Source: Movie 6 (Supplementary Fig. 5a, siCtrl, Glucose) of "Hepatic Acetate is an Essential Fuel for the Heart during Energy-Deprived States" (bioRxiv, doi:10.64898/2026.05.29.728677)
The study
The authors ask which circulating nutrients the mouse heart and its muscle cells can use when glucose and fatty acids are limited. They test acetate and the mitochondrial enzyme Acss1, which converts acetate to acetyl-CoA, using cultured cells, perfused hearts and fasted mice.

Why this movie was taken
It belongs to a set comparing control and Acss1-knockdown cells in different media. Primary cardiomyocytes from neonatal mice (postnatal day 1-3) were treated with non-targeting control siRNA. From the file name, this is the glucose condition, presumably the nutrient-supplied reference for cells in glucose-free medium with etomoxir (40 µM, to limit fatty acid use), with or without acetate; the exact medium is not stated. The legend gives 24 h of culture for the restricted conditions. Single-panel transmitted-light view on an inverted microscope; no fluorescent marker. Cultures are cardiomyocyte-enriched, so other cell types may be present. The printed clock runs from 00:00:00 to 00:00:15, apparently 15 s. Scale bar 20 µm.

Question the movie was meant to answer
What spontaneous contractile activity, if any, do these cells show, where in the field, and with what rate and regularity?

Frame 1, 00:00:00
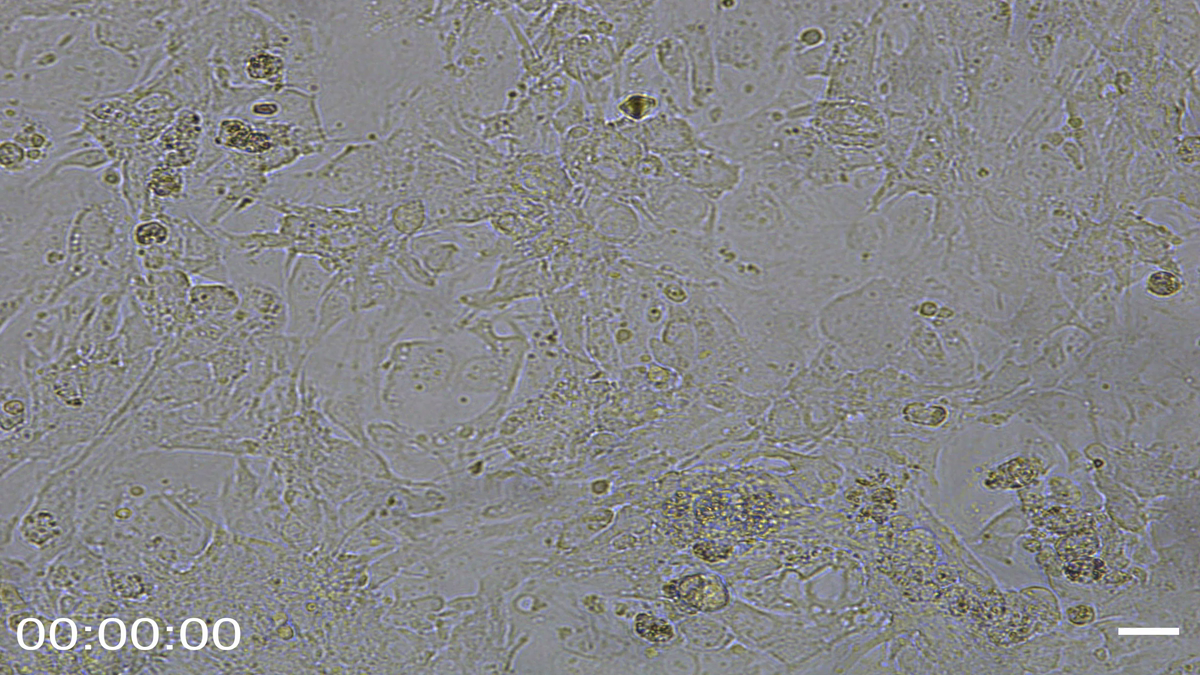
Neonatal mouse cardiomyocytes can beat without nerves. Spontaneous depolarisation opens L-type calcium channels, the sarcoplasmic reticulum releases more calcium, and myosin pulls on actin until SERCA and the sodium-calcium exchanger clear the calcium again. Where gap junctions join neighbours, one pacing cell can drive a whole patch. Myosin, SERCA and the sodium pump all consume ATP continuously, so beating is a live readout of fuel supply. These control-siRNA cells should retain Acss1, and glucose can feed both glycolysis and, through pyruvate, mitochondrial acetyl-CoA, so they set the reference against which fuel restriction and Acss1 loss can be judged.

The culture is a living but uneven sheet: most cells are attached, thin and spread, touching through processes and shared borders, with sparser areas between them. Thick, granular cells and clusters sit in the lower part of the field; their granules could be mitochondria, lipid droplets or vacuoles, and such dense cells are plausible cardiomyocytes, though some may be stressed. The very flat cells may include fibroblasts, but without a marker identity stays uncertain. Scattered rounded, dark bodies are probably dying or unattached cells. A single frame cannot tell contraction from rest; repeated, reversible shortening that tugs on neighbours would reveal beating.

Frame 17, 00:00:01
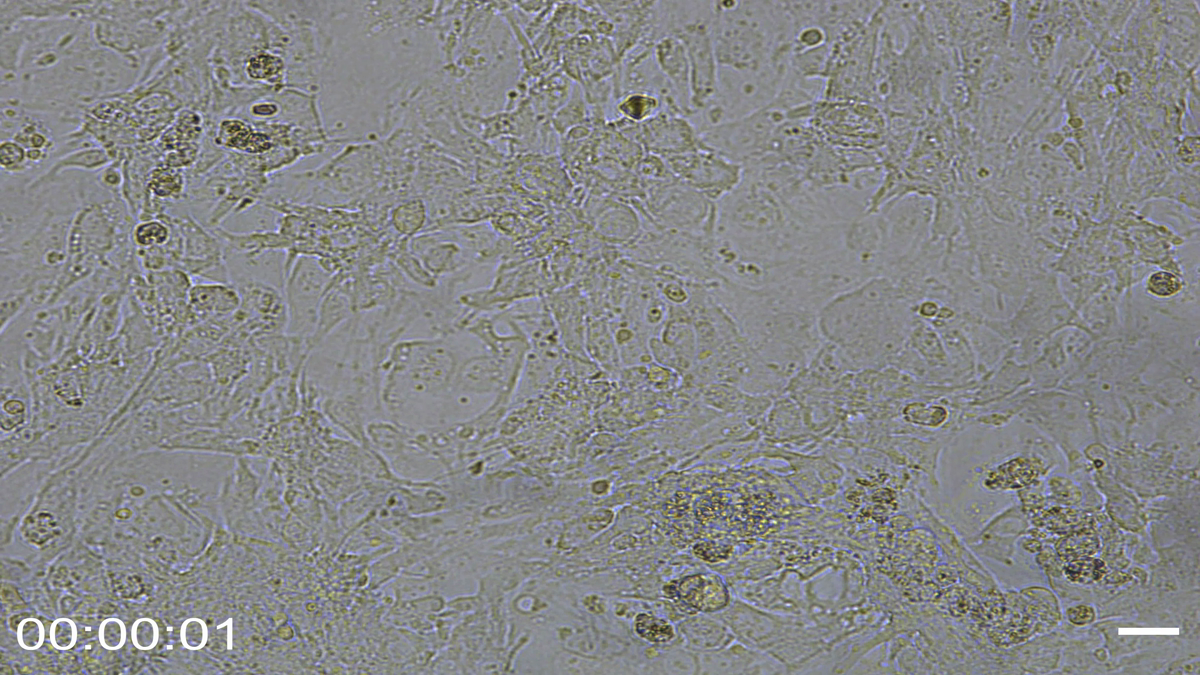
The sheet is already beating, fast and in many places. The connected cells in the upper centre start pulled together, with the dark rounded body they carry drawn toward the cells below. They then release and shorten five more times by 00:00:01, moving the body about 1.5 µm in and back. The last four intervals average 0.3 s, a rate near 3.3 per second. So calcium release, cross-bridge pulling and calcium clearance all fit into about a third of a second, which a healthy neonatal mouse cardiomyocyte can do when warm.

Other cells beat too. In the lower left, small bodies beside the granular sheet swing about 1 µm. The large granular cell in the lower centre shortens by up to about 1.5 µm as bodies on either side of it converge. The oval body to its upper right and a rounded body at the far right move inward in the same beats. The pull points toward several separate centres, so one patch tugging on everything is a poor explanation. Electrical coupling through gap junctions is the likely link, but nothing here reports it. Flat, thin areas between the centres hardly move and may be non-myocytes.

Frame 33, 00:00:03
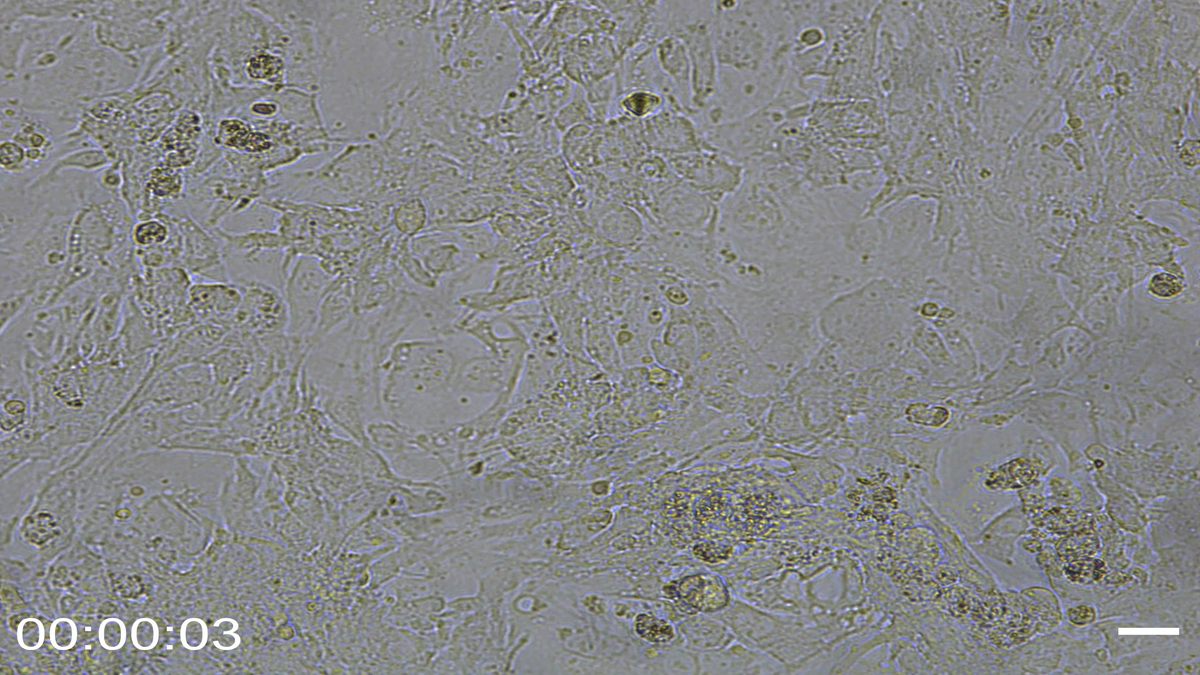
The beating continues without a break: the upper-centre patch contracts and relaxes six more times in about two seconds and ends this interval relaxed. Each stroke moves the dark body about 1.5 µm toward the cells below it, and each release takes it back to the same outer position. Strokes still come about every 0.3 s, so the rhythm is steady as well as fast. The dark body is probably a passive rider, since the cell borders beneath it move with it.

The granular sheet in the lower left and the large granular cell in the lower centre shorten in the same rhythm, and the oval and far-right bodies are pulled inward with them. Lower cells can look contracted one view before the upper patch, but the camera probably records different rows at slightly different moments, so that offset need not be conduction. A shared interval across the sheet fits one pacemaker driving coupled myocytes. Equal but independent clocks would be expected to drift apart.

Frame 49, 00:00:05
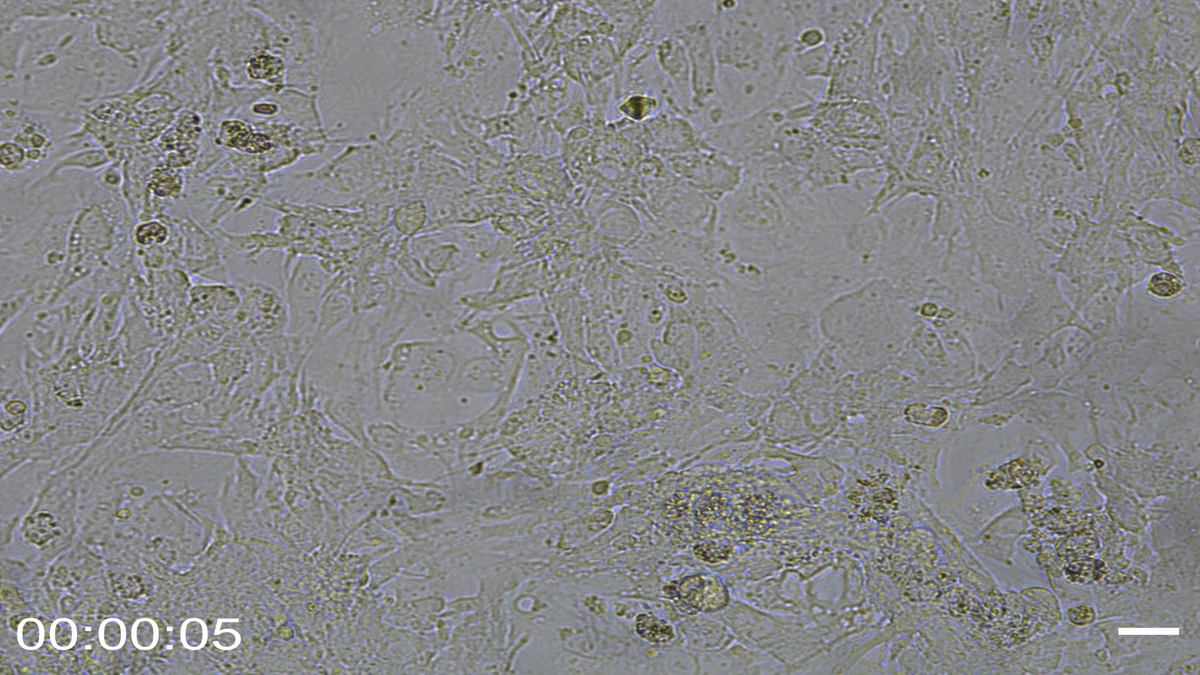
The sheet keeps its fast, even rhythm: the upper-centre patch shortens seven times before 00:00:05, and the last stroke is caught at the end. Between strokes the dark body returns to its outer position, so there is no long rest and no pairing of beats; intervals stay near 0.3 s. The constant direction and size of the movement, about 1.5 µm, suggest that the same cells pull through the same attachments on every beat, with calcium low enough between beats to let them re-lengthen fully.

The granular cells are not still. The large granular cell shortens by up to about 1.5 µm, the cluster beside it is drawn inward, and small bodies in the lower left swing by about 1 µm, all at the same rate as the patch. Activity is therefore spread across the culture rather than regional, though flat areas between the active cells show little motion of their own.

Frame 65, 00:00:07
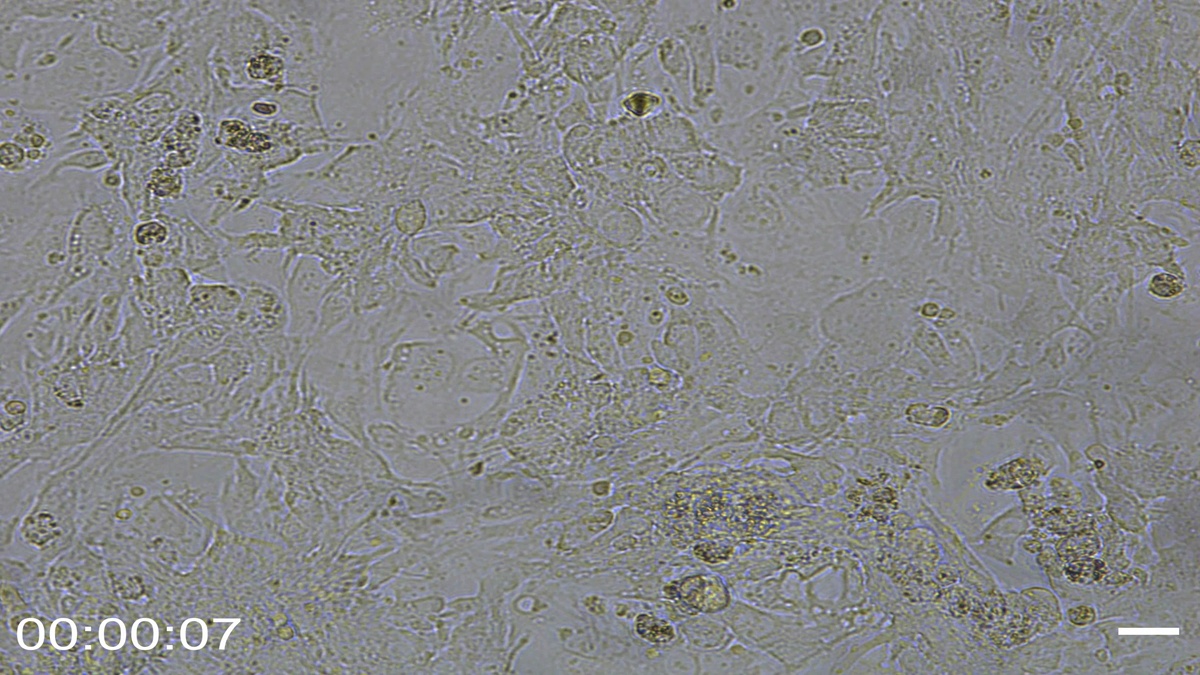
The upper-centre patch beats six more times and is caught relaxed at 00:00:07. At the start the dark body sits pulled toward the cells below; at the end it is back about 1.6 µm, but several complete beats lie between those two views. Each return fits SERCA and the sodium-calcium exchanger lowering calcium, cross-bridges detaching and stretched attachments recoiling. The patch reaches the same outer position after every stroke, so it is neither held in a prolonged contraction nor drifting toward contracture. The rate stays near 3.3 per second.

The large granular cell and the lower-left sheet cycle in step with it, and the oval and far-right bodies are drawn in and let go on the same beats. Full relaxation within 0.3 s implies brisk calcium removal, which costs ATP, but the movement does not tell which fuel supplies it.

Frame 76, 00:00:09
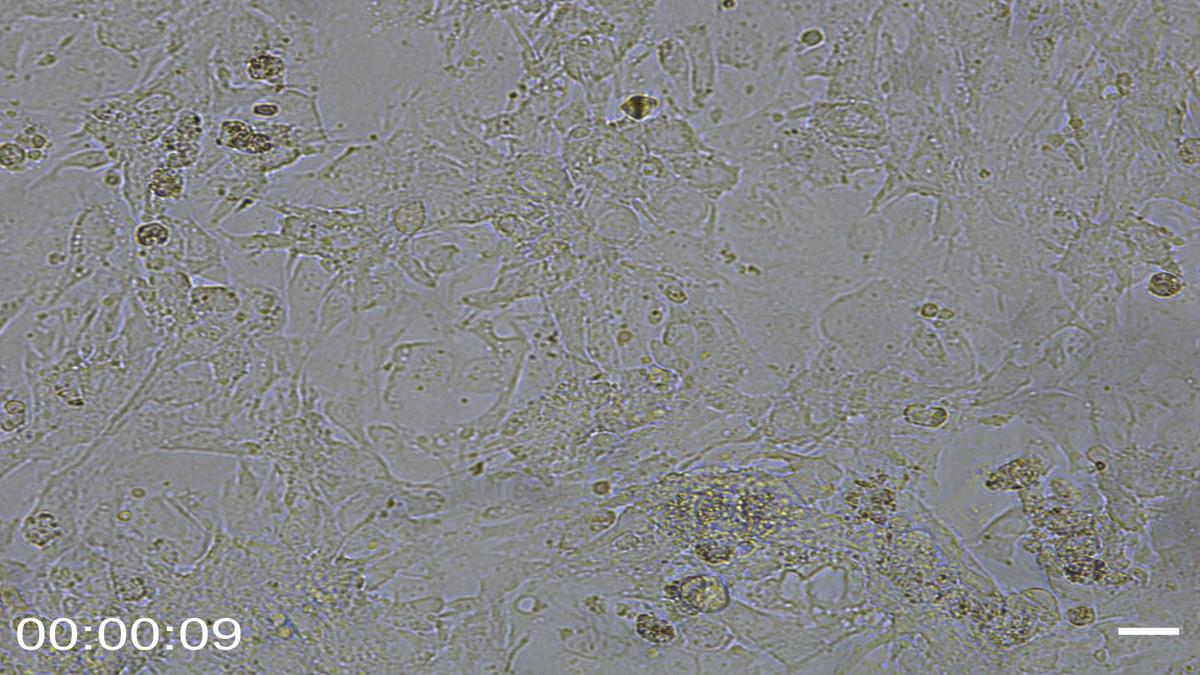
The upper-centre patch contracts five times in this short interval and is caught contracted at 00:00:09. The strokes remain about 0.3 s apart, so the pacing of this sheet is regular, and a rate near 2 Hz would miss about a third of the beats. Inward is the contracted position: as the dark body moves toward the cells below, small bodies beneath the patch move up toward it, and the oval and far-right bodies move inward as well.

The large granular cell clearly beats. Its two ends draw together by about 1.7 µm, roughly 4% of the distance between them, while the small body on one side and the granular cluster on the other both move inward. Opposite movement of the two ends is hard to explain by a neighbour's tug or by focus, so this cell probably generates its own force. The lower-left bodies swing by about 1 µm in the same rhythm.

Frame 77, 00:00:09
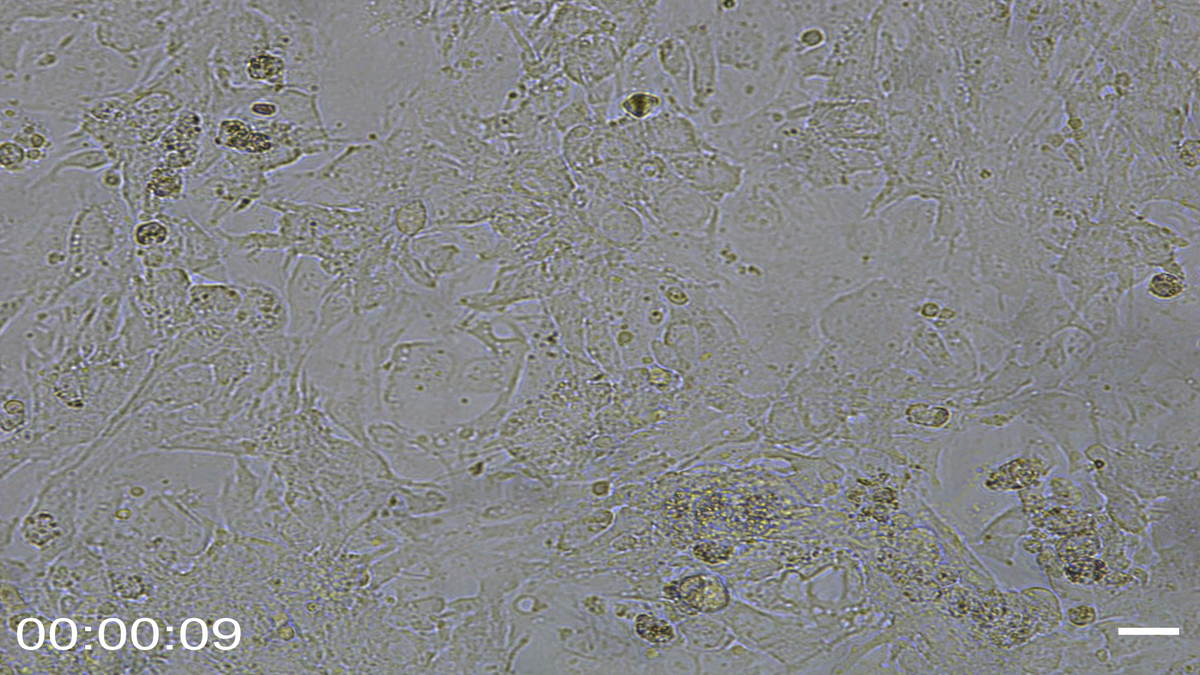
The whole sheet relaxes at once. The dark body moves back out almost 1 µm, the bodies beneath the patch move down and away, and the oval and far-right bodies return outward by 0.5-0.8 µm, all between two neighbouring views about 0.12 s apart. This fits calcium falling and cross-bridges detaching within a single beat, with stretched attachments recoiling.

The large granular cell re-lengthens in the same step: its ends separate by almost 2 µm, and the cluster beside it moves about 1 µm away. In the lower left the small bodies swing back by about 1 µm. Release that spreads in opposite directions from several centres at once fits many myocytes relaxing together, and argues against one patch pulling a passive sheet.

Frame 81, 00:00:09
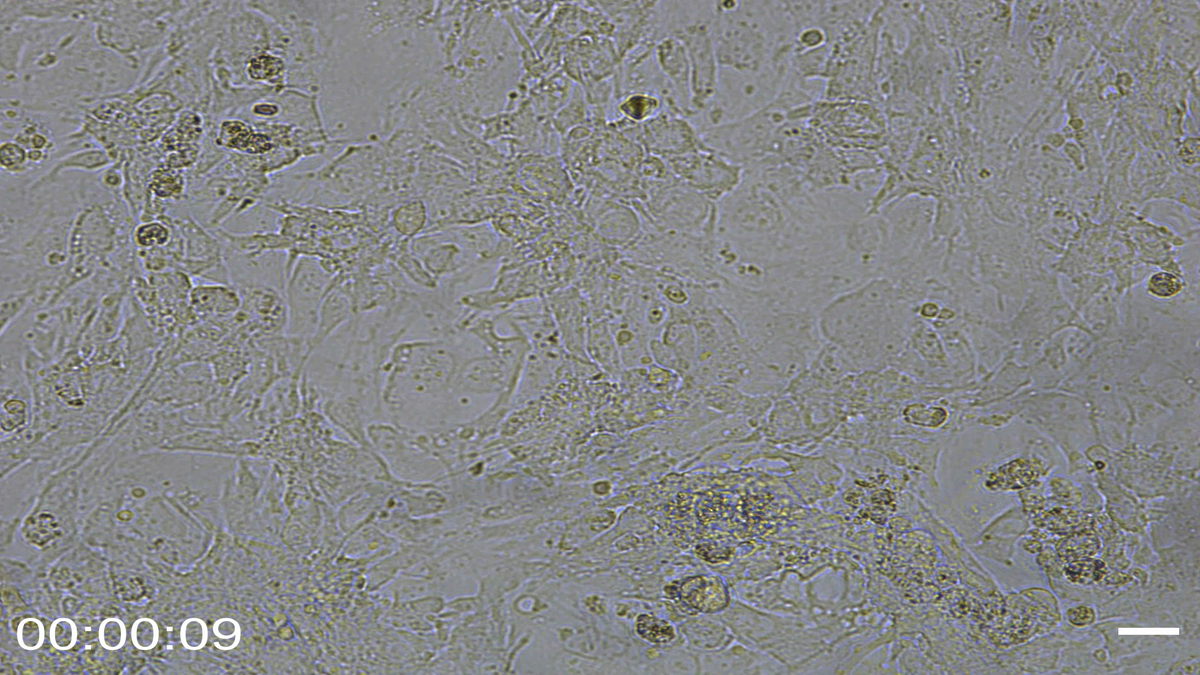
The sheet fits two beats into this interval of about half a second. The first appears as inward movement of the oval body, the lower-left bodies and the large granular cell, with the upper-centre patch pulled in one view later. All relax, and the second stroke then moves the dark body just over 1 µm toward the cells below. No long diastolic pause occurs; each rest lasts only one or two views, as expected with beats about 0.3 s apart.

Movement converges on more than one place. Small bodies below the upper-centre patch edge up and left toward it, while the cluster and the small body on either side of the large granular cell approach each other as that cell shortens by nearly 2 µm. Several contracting groups sharing one beat fit electrically coupled myocytes better than a single patch dragging its neighbours. The apparent one-view lead of the lower cells can come from row-by-row camera timing.

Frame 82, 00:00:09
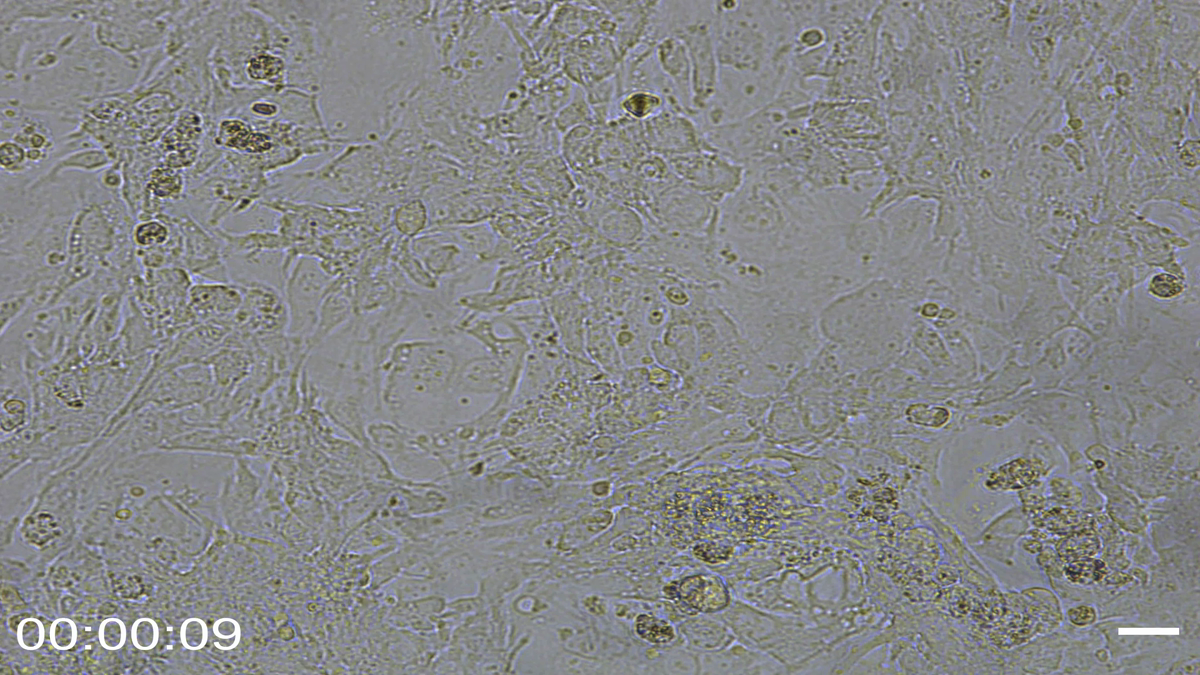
The sheet relaxes, completing the beat caught at the end of the last interval. The dark body moves almost 1 µm back out, the bodies beneath the patch move down by about 0.6 µm, and the oval body moves almost 1 µm outward. The large granular cell re-lengthens by nearly 2 µm as the cluster beside it moves almost 1 µm away. These are the converging movements in reverse, as expected when calcium falls, cross-bridges detach and stretched neighbours recoil. The opposite directions seen around several centres are not what a change of focus would produce.

The return is complete within about 0.12 s. Fast relaxation is what lets the cells refill their calcium stores and beat again about 0.3 s after the previous stroke.

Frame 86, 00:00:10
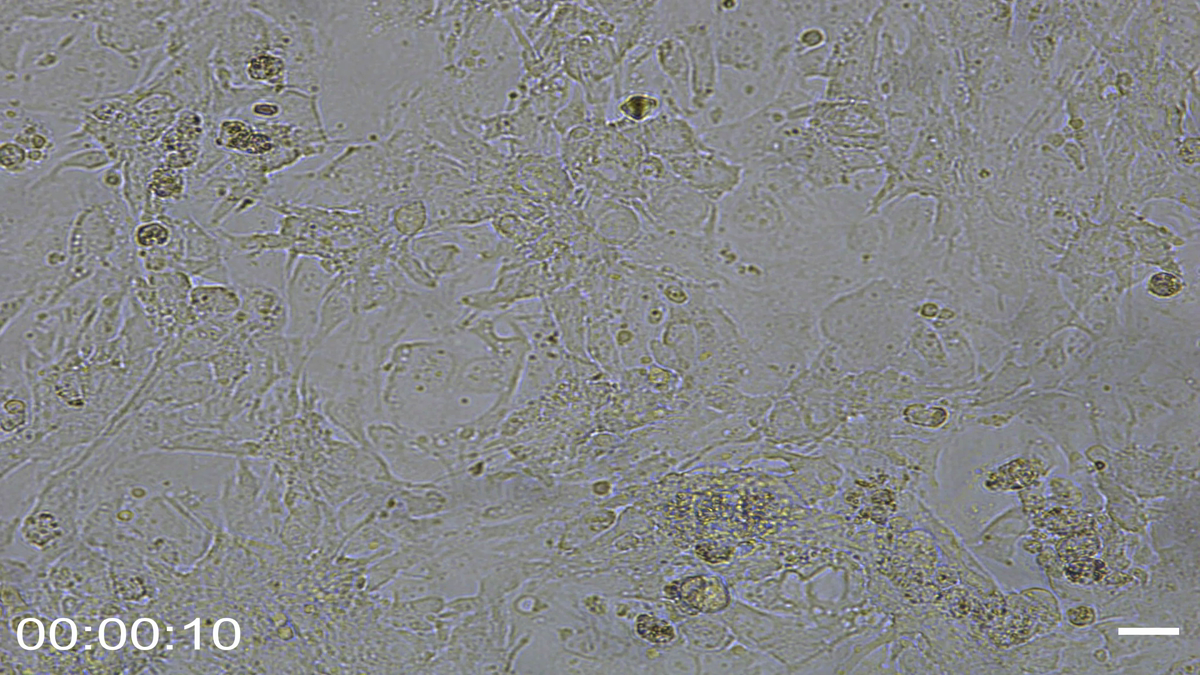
The sheet beats twice more. A first stroke pulls in the lower-left bodies, the oval body and the large granular cell, with the upper-centre patch following in the next view. After a brief release, a second moves the dark body about 1.3 µm toward the cells below. Rapid calcium release and cross-bridge pulling therefore recur after only a tenth or two of a second of rest, and the rate remains near 3.3 per second.

Small bodies beneath the patch edge up, the oval and far-right bodies move inward by 0.6-0.7 µm, and bodies on the upper left shift toward the centre by about half a micrometre. The large granular cell again shortens by 1.6-1.8 µm. Each region moves toward its own centre on the same beat, so coupled active myocytes are likely throughout, with thinner cells between them probably stretched passively.

